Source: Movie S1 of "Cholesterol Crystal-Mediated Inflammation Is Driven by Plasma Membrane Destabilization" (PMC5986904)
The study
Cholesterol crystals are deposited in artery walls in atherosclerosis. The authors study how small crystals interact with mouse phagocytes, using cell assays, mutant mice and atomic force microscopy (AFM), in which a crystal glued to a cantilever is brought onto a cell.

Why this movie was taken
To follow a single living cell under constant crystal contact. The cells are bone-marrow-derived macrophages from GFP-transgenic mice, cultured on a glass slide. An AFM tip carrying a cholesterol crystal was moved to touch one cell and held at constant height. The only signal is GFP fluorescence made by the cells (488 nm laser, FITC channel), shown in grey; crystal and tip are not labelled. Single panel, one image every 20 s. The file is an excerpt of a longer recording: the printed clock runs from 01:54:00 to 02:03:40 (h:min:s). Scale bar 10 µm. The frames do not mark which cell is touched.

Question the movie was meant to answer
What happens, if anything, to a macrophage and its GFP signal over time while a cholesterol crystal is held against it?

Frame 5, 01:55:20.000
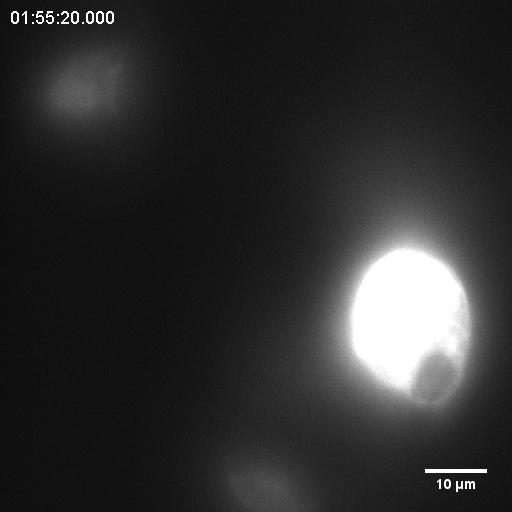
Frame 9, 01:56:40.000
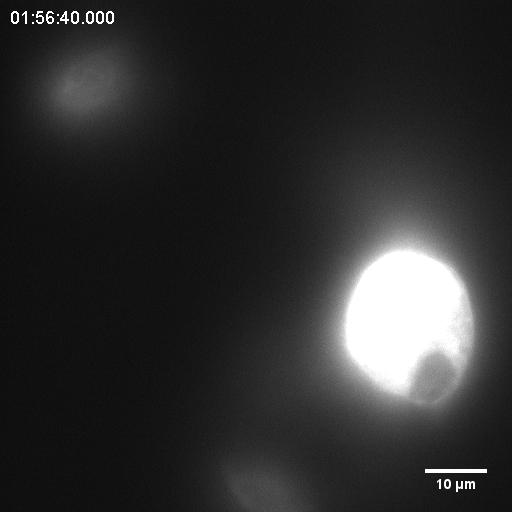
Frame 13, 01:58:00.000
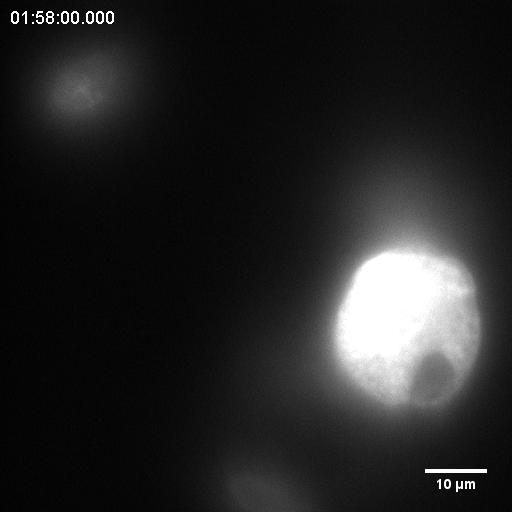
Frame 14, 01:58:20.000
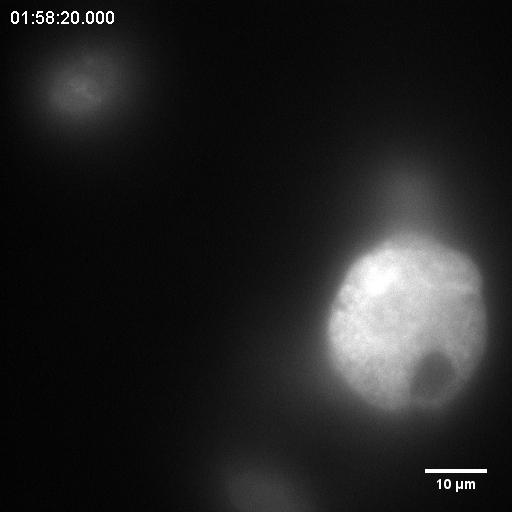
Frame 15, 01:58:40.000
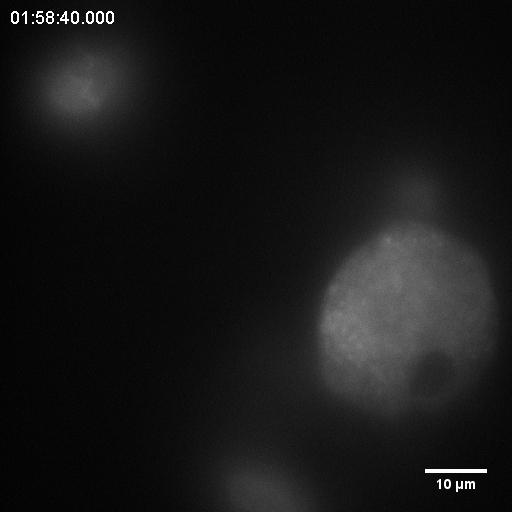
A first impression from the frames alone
The cell widens for over two minutes before protein clearly escapes. Seen: width rises smoothly from about 19 to 23.5 µm with little gain in length, without ruffles, before the clear GFP fall. Established: pyroptotic and oncotic cells can take up ions and water before large molecules escape. Inference: small lesions or gasdermin pores may open first, with a larger opening later. This suggests two stages rather than a single puncture. Saturation could hide an early modest leak.

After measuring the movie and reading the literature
The cell widens before its protein leaks out
In the one macrophage filmed, the outline widened by roughly a tenth to a sixth over about two minutes before its fluorescent protein clearly escaped, but the movie cannot show whether the cell gained volume or only flattened.

What cannot be settled comes first. Whether the cell gained volume, whether small solutes leaked before GFP, and whether the crystal caused the widening all need tests that this footage does not allow. The evidence is one cell in one movie.

What is seen is clear. The macrophage's width is flat at 19.6 µm for five frames, then rises at every frame to 23.3 µm. A breakpoint at frame 5.25 fits far better than a straight line. Growth then runs on into the burst. The size of the gain depends on the edge definition: 16% by steepest edge at frame 12, 8-12% by fixed brightness levels. Length grows too, by 7%, but at the same slow rate before and after the width onset, so the new event is sideways. The neighbouring cell's half-max size does not grow, and focus is steady to frame 10.

The first reader feared that clipping could hide an early leak. The blur halo around the cell, which is not clipped, stays within about 6% of baseline to frame 12 in the main fit, then falls to 96, 79 and 41%. The dark spot and the dimmer rim agree. Against this, one halo variant falls 7% by frame 10, the brighter rim dips at frame 12, brightness steps up at frame 11, and escaped GFP can inflate the halo. A loss of about 10% before the burst therefore remains possible. Clear loss follows the start of widening by about two minutes.

I favour swelling before lysis, at about 60%. Flattening at constant volume, at about 30%, predicts the same conserved light and fits the sideways growth. Two lesion sizes are an untested inference. Gasdermin D is disfavoured by the paper's knockdowns, and raised potassium does not protect (Fig. 3B, 3F).

In the companion movies, 0 of 4 show a touched vesicle widening, including the one crystal-touched vesicle that loses GFP. These are vesicles, not cells, so they neither repeat nor refute the finding.

The source paper says that GFP stayed steady and was then suddenly lost. Its Fig. 4I shows this same cell larger by 1:58, without measuring it. The nearest known result is 3D swelling of up to 50% before lysis in pyroptotic macrophages; ferroptosis follows the same order. What is left as new is the timing in one crystal-touched cell, a modest case of a known kind.

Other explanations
1. Flattening or spreading at constant volume (tip pressure, or loss of cortical support). About 30%. For: new growth is in width only; top edge fixed; conserved halo. Against: no known trigger at 1 h 55 min, and it runs smoothly into lysis. The test (3D volume) cannot be run.
2. Focus or display change. About 5%. For: background step at frame 11, neighbour sharpening at frames 12-13. Against: onset at frame 6 with neighbour blur and background steady to frame 10.
3. GFP loss starting with the widening, hidden by clipping. About 5%. For: one halo variant falls 7% by frame 10, and escaped GFP can inflate the halo. Against: main fit, second sector, dark spot and dimmer rim hold.
4. Saturation bloom. Below 2%. Against: the signal is not rising at onset.

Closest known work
PMC6294780 (passages read), nearest: mouse bone-marrow macrophages swell by up to 50% from about 13 min before sudden lysis, measured in 3D. Same: gradual enlargement before protein release. Differs: pyroptosis, volume measured, lysis marked by dye.
PMC10987646 (passages read): in ferroptosis, swelling, then small NINJ1 lesions, then rupture.
PMC10657445 (passages read): swelling itself activates NINJ1 in fibroblasts; no crystals in the passages returned.
PMC8167089 and PMC9754625: abstracts only.
PMC5986904: the source, read by passages.
Left as new: only the timing of widening relative to GFP loss in one crystal-touched macrophage. Searches returned no such size measurement for cholesterol crystals in titles or abstracts.

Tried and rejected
Counting saturated pixels or thresholding at 240: insensitive, as the rim dims while the outline grows. In-cell brightness: clipped. Outlines drawn through the dark spot: unstable, so I used side-edge bands. Traced outline area (+21%): depends on interpolation across the spot, so not relied on; the outline cutting round the spot gives +17%. Neighbour gradient edges as a control: too blurred; half-max used instead. Dark spot as the crystal: centre moves under 3 px, but identity unknown. Frame 11 background drop as GFP change: additive over the field.

